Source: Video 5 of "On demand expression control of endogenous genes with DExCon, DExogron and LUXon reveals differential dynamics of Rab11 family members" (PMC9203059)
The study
The authors use CRISPR knock-in to put fluorescently tagged endogenous genes under an inducible promoter, switched by doxycycline or by light (the light version is called LUXon), and use it to study the Rab11 family of vesicle-trafficking GTPases (Rab11a, Rab11b, Rab25).

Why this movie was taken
It is part of the description of LUXon at the Rab25 locus in A2780 human ovarian cancer cells, which do not normally express Rab25. Green is mNeonGreen-Rab25 made from the endogenous locus; red is mCherry-NLS, a nuclear reporter carried with the light-sensitive PA-Tet-OFF system. Cells had blue light (10 h) and were filmed live 18 h after illumination, on a spinning disc confocal with a 63× objective. One frame per 1 s, 1 min in total; no clock or scale bar is visible. Large panel: merge of several cells. Small panels on the right, apparently the upper cell: green, red, merge.

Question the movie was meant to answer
Where is light-induced Rab25 in the cell, and how do the Rab25-positive structures behave over one minute?

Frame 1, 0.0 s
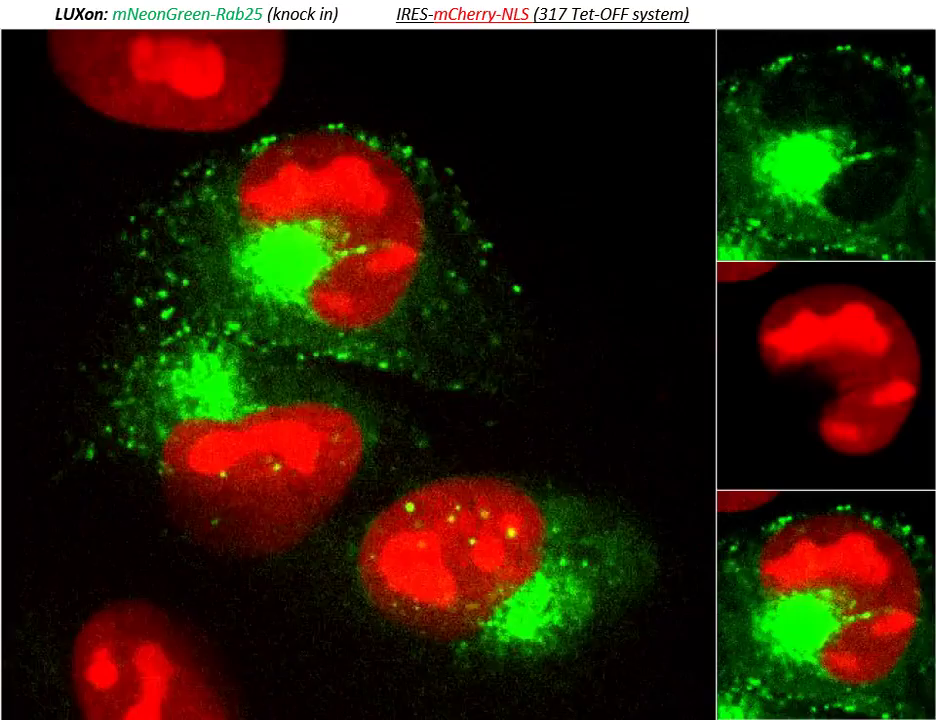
Rab25 is a small GTPase of the Rab11 family. In its GTP-bound form it sits on recycling endosomes and recruits effectors and motors that return internalised cargo, such as integrins, to the plasma membrane; after GTP hydrolysis, GDI can extract it into the cytosol. These A2780 cells normally keep the gene silent, so the mNeonGreen-Rab25 seen here reports protein made from the endogenous locus after blue light. The movie asks whether this new protein joins working trafficking membranes, and how they move within a minute.

Eighteen hours after illumination, three cells have clearly made Rab25, and it has already sorted into distinct pools. Each concentrates it in a dense juxtanuclear cluster, probably the recycling compartment around the centrosome, though no centrosome marker confirms this. In the upper cell the cluster nestles in the concavity of a kidney-shaped nucleus, and a thin Rab25-positive strand runs into a nuclear cleft. Separate puncta line that cell's periphery, where carriers could deliver or collect cargo, over a faint, probably cytosolic haze.

Two other nuclei contain mCherry-NLS, brightest in what are probably nucleoli, yet show no obvious Rab25 around them. Carrying the light system therefore does not guarantee visible induction. Direction of transport cannot be read from one frame.

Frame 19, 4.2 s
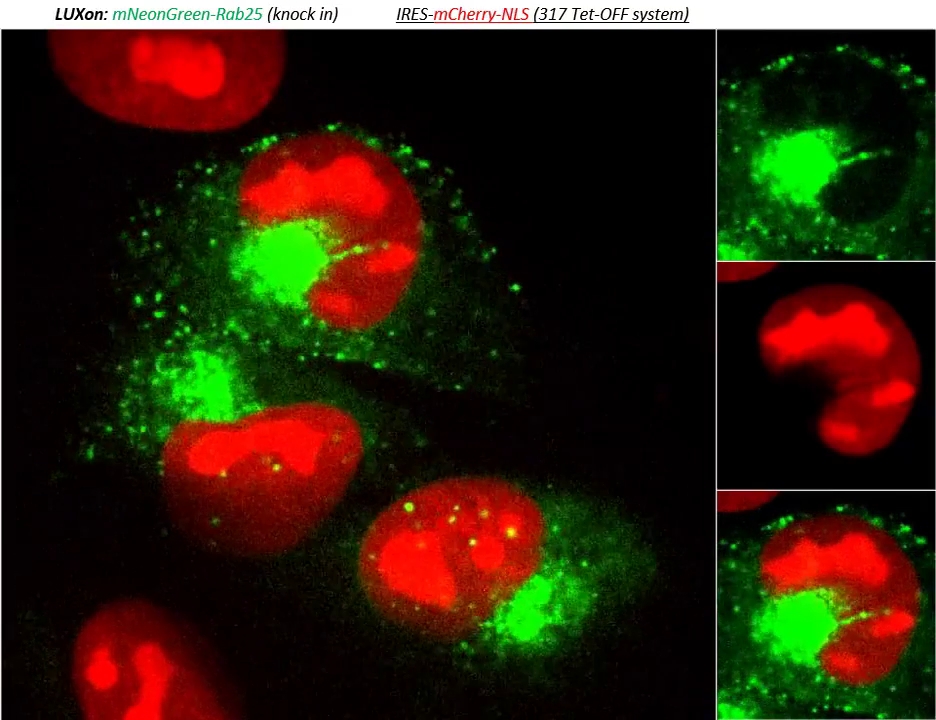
The Rab25 compartments hold their positions while the smaller carriers around them rearrange, as expected if the new protein sits on working membranes rather than in inert aggregates. In all three expressing cells the juxtanuclear cluster stays beside its nucleus, with only its ragged margin changing. In the upper cell's cytoplasm, many puncta between cluster and edge shift or change brightness within seconds. Some probably ride microtubules, but vesicles leaving the optical section would look similar, and I cannot follow one from cluster to periphery.

Several peripheral puncta, including an isolated one at the cell's far margin, barely move; they may be tethered near the plasma membrane or simply pausing.

The strand in the nuclear cleft persists, its beads giving way to a more continuous line. This fits a tubule or a file of vesicles confined to a cytoplasmic channel, with no clear direction of travel. Small Rab25 spots overlying the two lower nuclei also stay put, so they behave differently from the cytoplasmic carriers; their identity is unclear.

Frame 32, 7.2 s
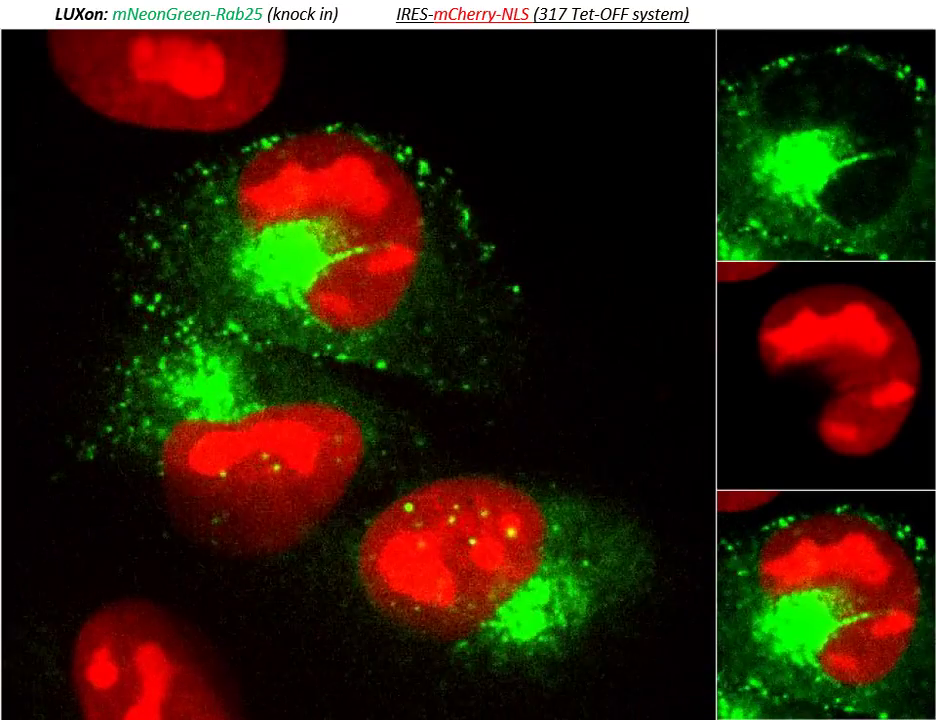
Rab25 carriers keep exchanging positions and brightness at the cell edge while the perinuclear stores stay put, so the fast behaviour belongs to small membranes rather than the whole compartment. Along the upper cell's margin beside the nucleus, Rab25 puncta become brighter and partly elongated over the last second or two. Carriers gathering beneath the plasma membrane, or moving into the optical plane, would both look like this; fusion cannot be claimed without a cargo or membrane marker. The isolated punctum at the far margin still hardly moves, which supports tethering or a long pause.

The upper compartment does change at its edge: by 6–7 s two short fingers begin to stand out from its lower side, as tubules growing from it or vesicles lining up there would.

The strand in the nuclear cleft now joins the cluster as a smooth, curved line along the lower nuclear lobe, while its far end has faded. That favours a flexible tubule drawn out of the compartment, though closely spaced vesicles remain possible.

The spots over the lower nuclei mostly hold position; an extra one appears over the middle nucleus at the end, too briefly to interpret.

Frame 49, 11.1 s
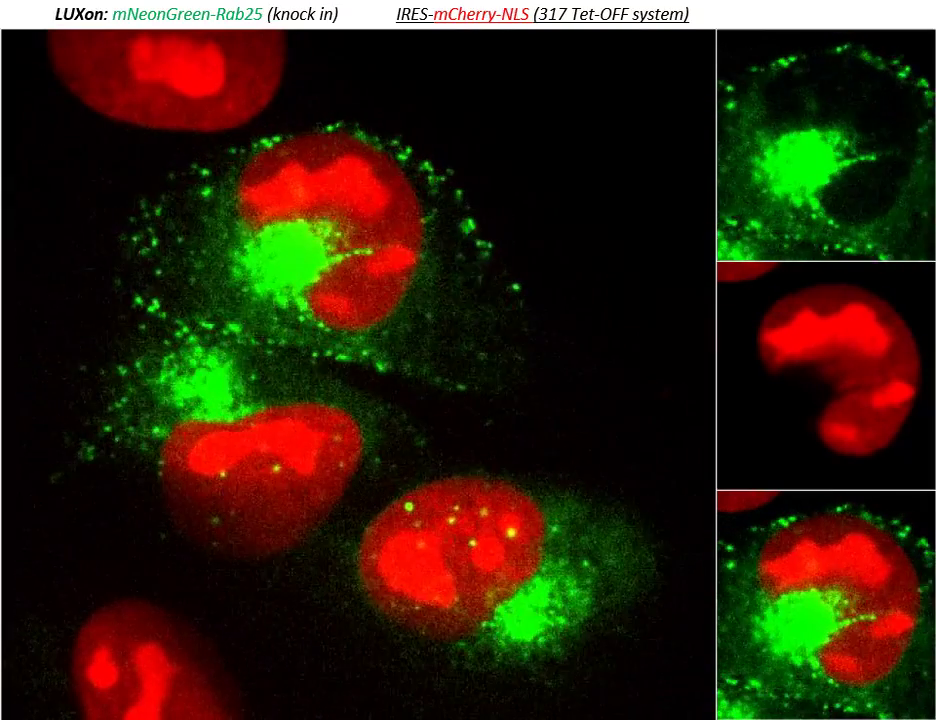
The Rab25 carriers keep reorganising at the cell cortex while the juxtanuclear stores stay anchored. Along the upper cell's border with its middle neighbour, Rab25 puncta become more numerous and form a clearer row from about 9 s. This is probably local reshuffling beneath the membrane or entry into the optical section; no stream of carriers from the cluster can be traced to it. Puncta on the opposite margin also regroup, yet the isolated one stays fixed, so mobile and long-paused carriers coexist in the same cell.

The strand in the nuclear cleft has become beaded again, with its curved base less distinct and a bright spot toward its outer end. My earlier preference for a smooth tubule was too strong: a tubule with moving swellings or a file of vesicles fits equally well, and net direction is still unreadable.

The extra spot over the middle nucleus is gone while its neighbours remain, consistent with a mobile vesicle passing above or below the nucleus.

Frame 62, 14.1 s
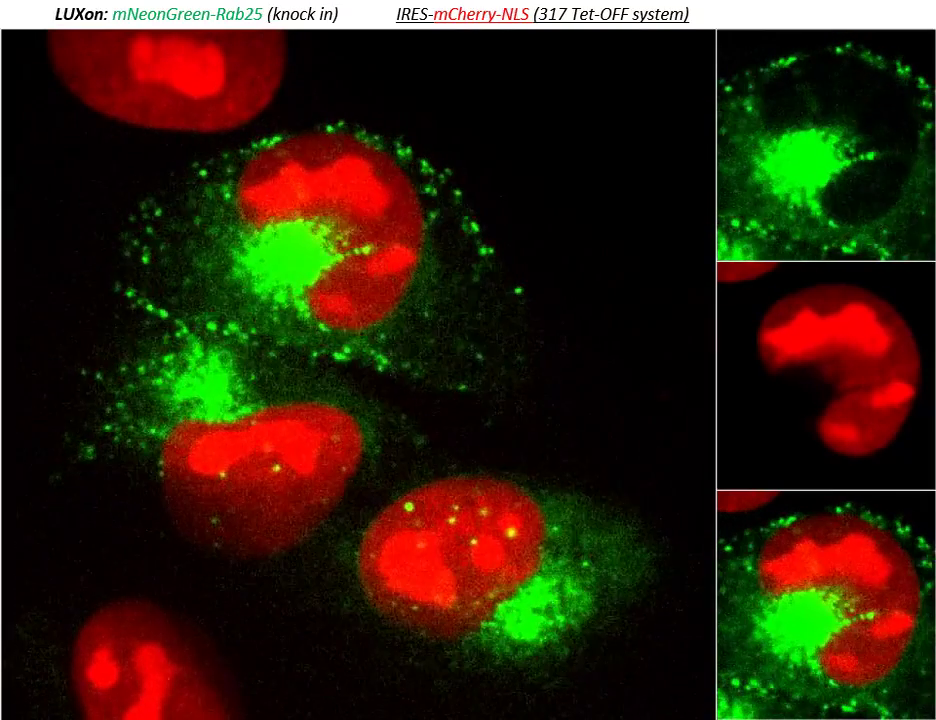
Rab25 carriers regroup at the contact between the upper and middle cells while the large juxtanuclear stores stay anchored. Over about 2 s, a loose group of puncta at the left end of this contact gives way to a file that runs obliquely toward the middle cell's cluster. Carriers sharing a microtubule or a strip of cortex could line up this way. The file might belong to either cell, because no membrane marker shows the boundary, and I cannot follow single puncta well enough to give it a direction. Farther along the same border, the row described earlier becomes patchier, so that gathering was transient.

The strand in the nuclear cleft now breaks into separate beads near its outer end, which stays in place. This shifts the balance toward a file of vesicles, or a tubule pinching into pieces, although part of a tubule leaving the optical section would also leave gaps.

The spots over the two lower nuclei remain fixed, in contrast to the mobile carriers.

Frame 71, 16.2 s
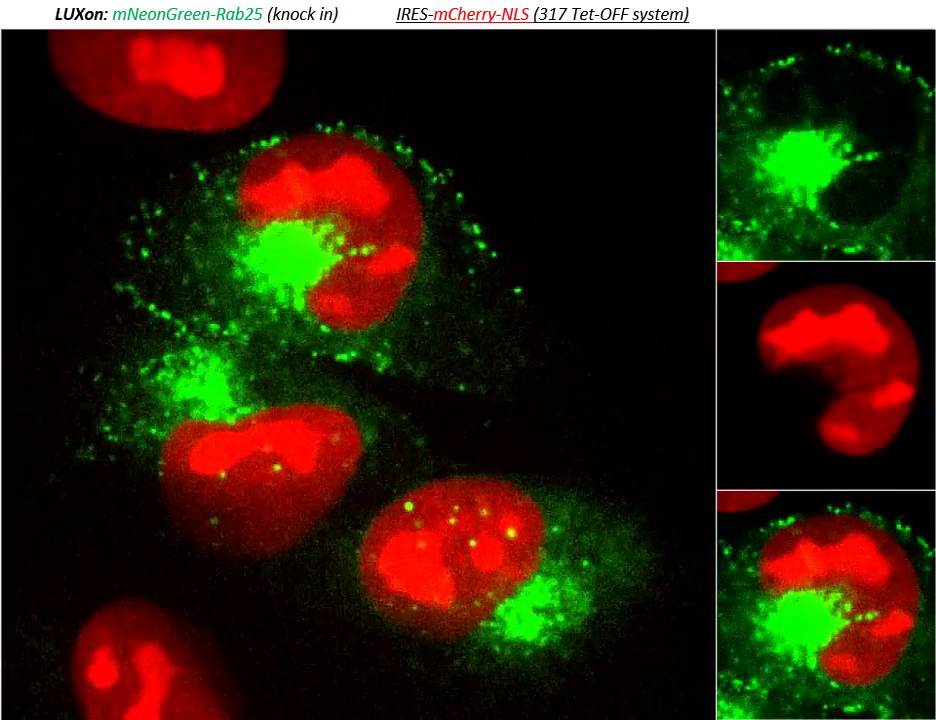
The Rab25 carriers keep the alignment they adopted at the contact between the upper and middle cells, while individual puncta shift only slightly within it. The oblique file persists for the full 2 s and, at its inner end, leads into the puncta along the upper cell's lower border rather than clearly entering the middle cell's cluster. This makes a shared strip of cortex somewhat more likely than a track radiating from that cluster, though a microtubule running along the contact would look the same.

The juxtanuclear stores remain anchored, but their margins change: short finger-like extensions stand out along the lower side of the upper cluster, while the middle cluster's spiky upper edge becomes more broken up. These may be tubules or vesicles crowding the compartment's edge, and none can be seen detaching.

In the nuclear cleft, the beads draw together and then separate again by 16.2 s. Such reversibility weakens my earlier idea of a tubule pinching into pieces.

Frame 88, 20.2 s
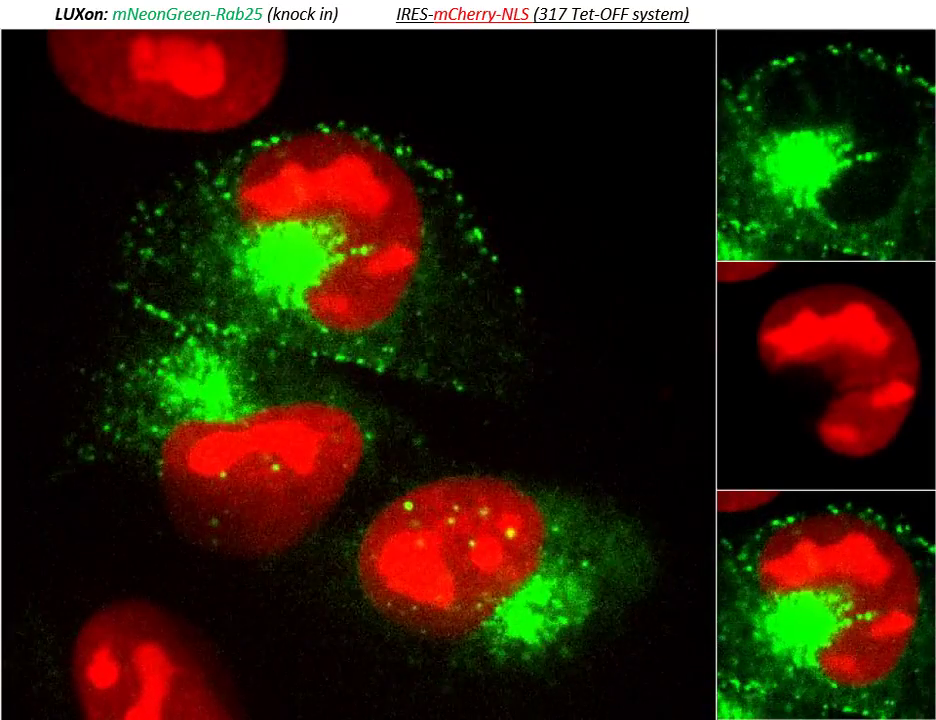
The Rab25 carriers at the contact between the upper and middle cells settle into a tighter linear arrangement, while the juxtanuclear stores remain anchored. At the left end, the oblique file closes up into an almost continuous line. Farther along, the loose clumps beneath the upper cell's nucleus thin out by about 18 s into a straight row of puncta that follows the edge where the cytosolic Rab25 haze stops. That match to the cell's edge strengthens the case for carriers held at or just under the cortex, though microtubules running parallel to the edge could also align them. Nothing here shows whether they fuse with the plasma membrane.

In the nuclear cleft, the inner beads fade to leave a gap beside the cluster, then partly bridge it again, while the outer beads stay put. This looks like local shuttling or a tubule flexing through focus, with no net export. The short fingers under the upper cluster persist without visibly detaching.

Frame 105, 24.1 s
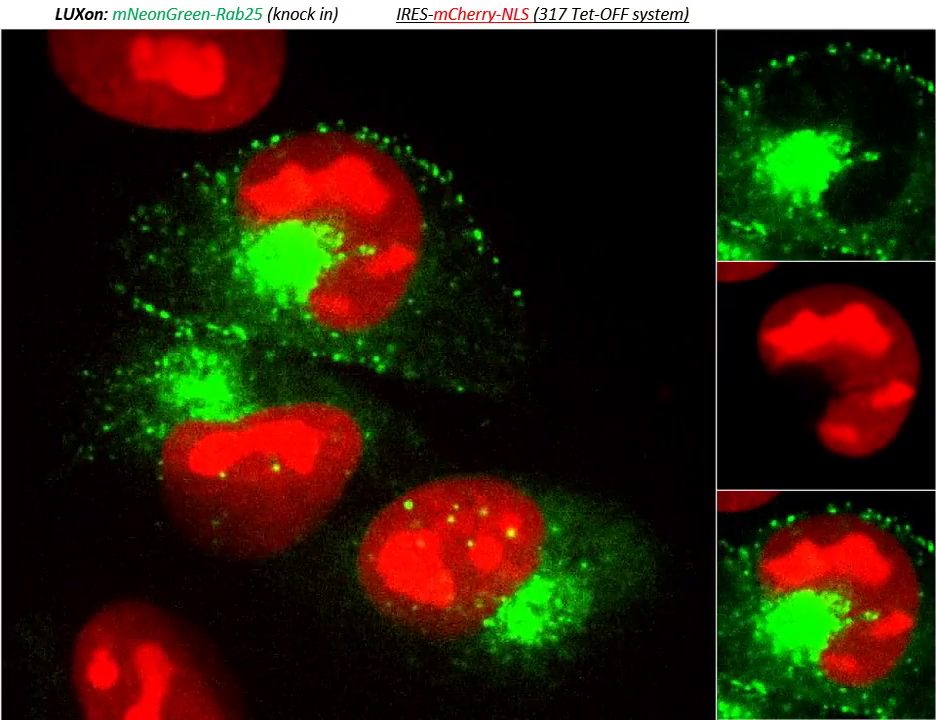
The upper cell's recycling compartment shortens the Rab25-positive fingers along its lower side while its core stays anchored. The two fingers, thin and parallel at 20–22 s, draw up into stubby lobes by 24.1 s. As the one beside the nucleus shortens between 22 and 23 s, its tip stays behind as a separate spot, still there at 24.1 s. This could be a carrier pinched off, or the end of a tubule whose neck is too thin or too dim to see; the spot does not travel away, so export is not shown. Either way, the compartment's edge is remodelled within a second or two.

At the contact with the middle cell, Rab25 carriers extend the oblique file inward: loose puncta at its inner end condense into a short, bright, elongated segment by 24.1 s. Closely packed vesicles or a small tubule would both fit. Beneath the nucleus, the tight row opens into separate, less evenly aligned puncta, so carriers there are held only loosely at the edge.

The outer bead in the nuclear cleft persists beyond a weakly labelled gap, still without net export, and the isolated peripheral punctum remains fixed.

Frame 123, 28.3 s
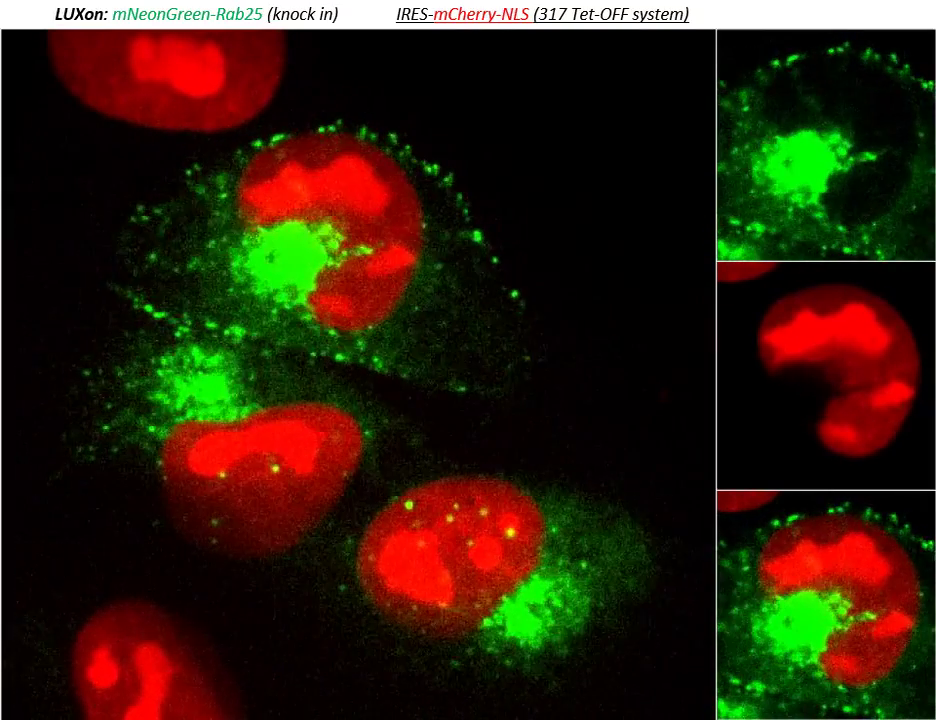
The upper cell's Rab25 compartment loosens locally while staying anchored in the nuclear concavity. From about 26 s a small Rab25-poor spot opens inside the dense cluster and persists to 28.3 s, and the margin facing away from the nucleus becomes more granular. The cluster is therefore probably packed vesicles and tubules rather than one solid mass. The spot could be a gap between them, an unlabelled organelle pushing in, or different membrane entering the optical section.

At the contact with the middle cell, the short bright segment at the file's inner end separates into distinct puncta by about 26 s. That favours closely packed carriers over a stable tubule. The file keeps its path as its outer end thins, so the alignment outlasts any particular grouping of carriers.

In the nuclear cleft, Rab25 again bridges the gap to the cluster as a slanting strand. This reconnection supports back-and-forth movement or a flexing tubule, without visible net export.

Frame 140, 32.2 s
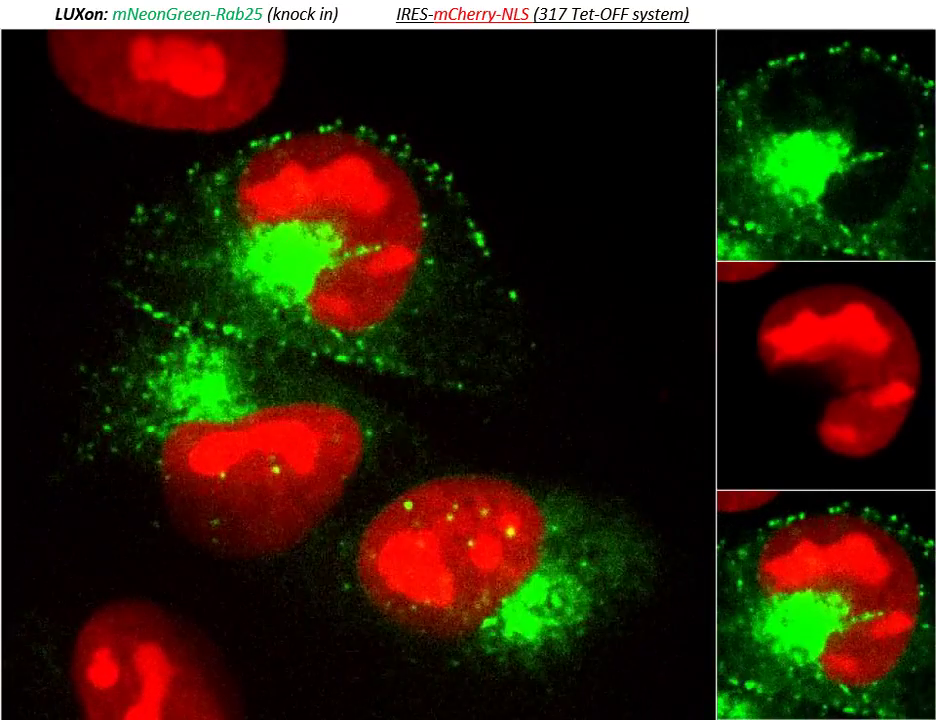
The Rab25 strand in the upper cell's nuclear cleft straightens while staying attached to its compartment. Broad and irregular at 28.3 s, it is a thin, evenly beaded line by 32.2 s, still reaching toward the far side of the nucleus. A tubule pulled taut or a file of vesicles on one microtubule would both look like this. Its bright tip shifts slightly outward, mostly in the last second, but reaches no farther than it did at the start of the movie, so there is still no sign of net export.

The Rab25-poor spot inside the upper cluster is clear at about 30 s but has largely filled in by 32.2 s, so the gap was temporary, as expected if membranes shift within a packed compartment or through focus. In the lower-right cell, the cluster develops dark gaps and a more looped outline, suggesting similar internal rearrangement there.

On the upper cell's free margin, separate Rab25 puncta draw into a short file along the edge, close to the isolated punctum that remains fixed. Alignment along the cortex is therefore not unique to the cell contact.

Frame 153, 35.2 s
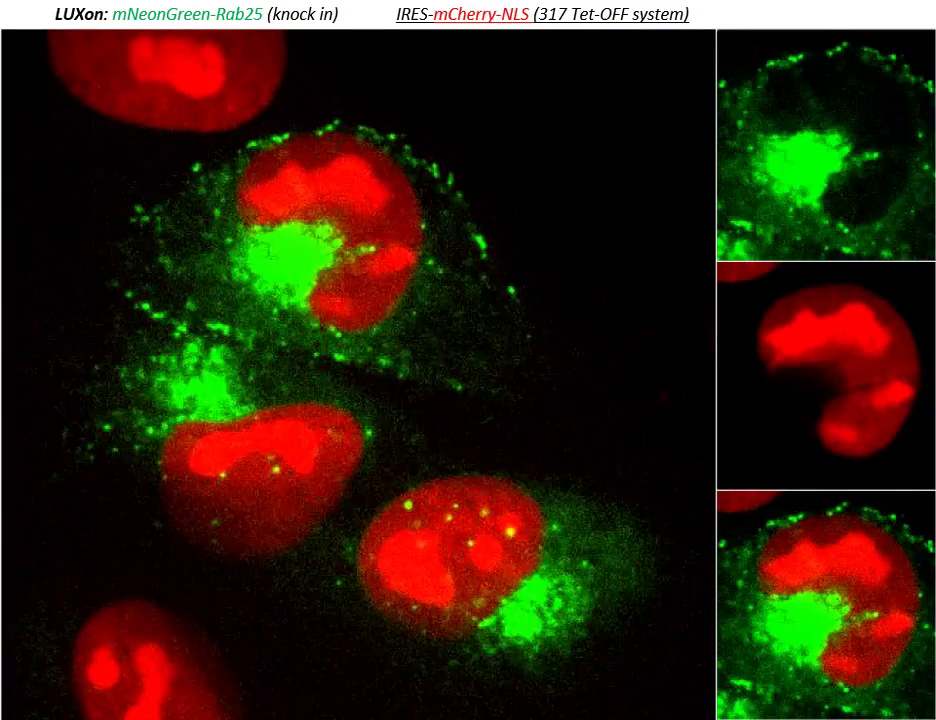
The Rab25 carriers at the contact between the upper and middle cells disperse slightly from their line, while the juxtanuclear stores stay anchored. By 35.2 s the oblique file has split into separate, less evenly aligned puncta, mostly at its outer end, but they still follow the same path. Something lasting, cortex or a microtubule, probably sets the path, while individual carriers bind it only briefly. Over the upper cell's nucleus the opposite happens: cortical puncta close up into short, nearly continuous segments. Clustering or focus could explain this, and fusion cannot be inferred.

In the nuclear cleft, the straight strand lasts only briefly. It becomes broader and granular by about 34 s, then a few beads with a bright outer end that does not advance. A stably taut tubule is now less likely; loosely linked vesicles or a flexing tubule fit better.

The lower-right cluster partly refills its dark gaps, so its rearrangement is also reversible.

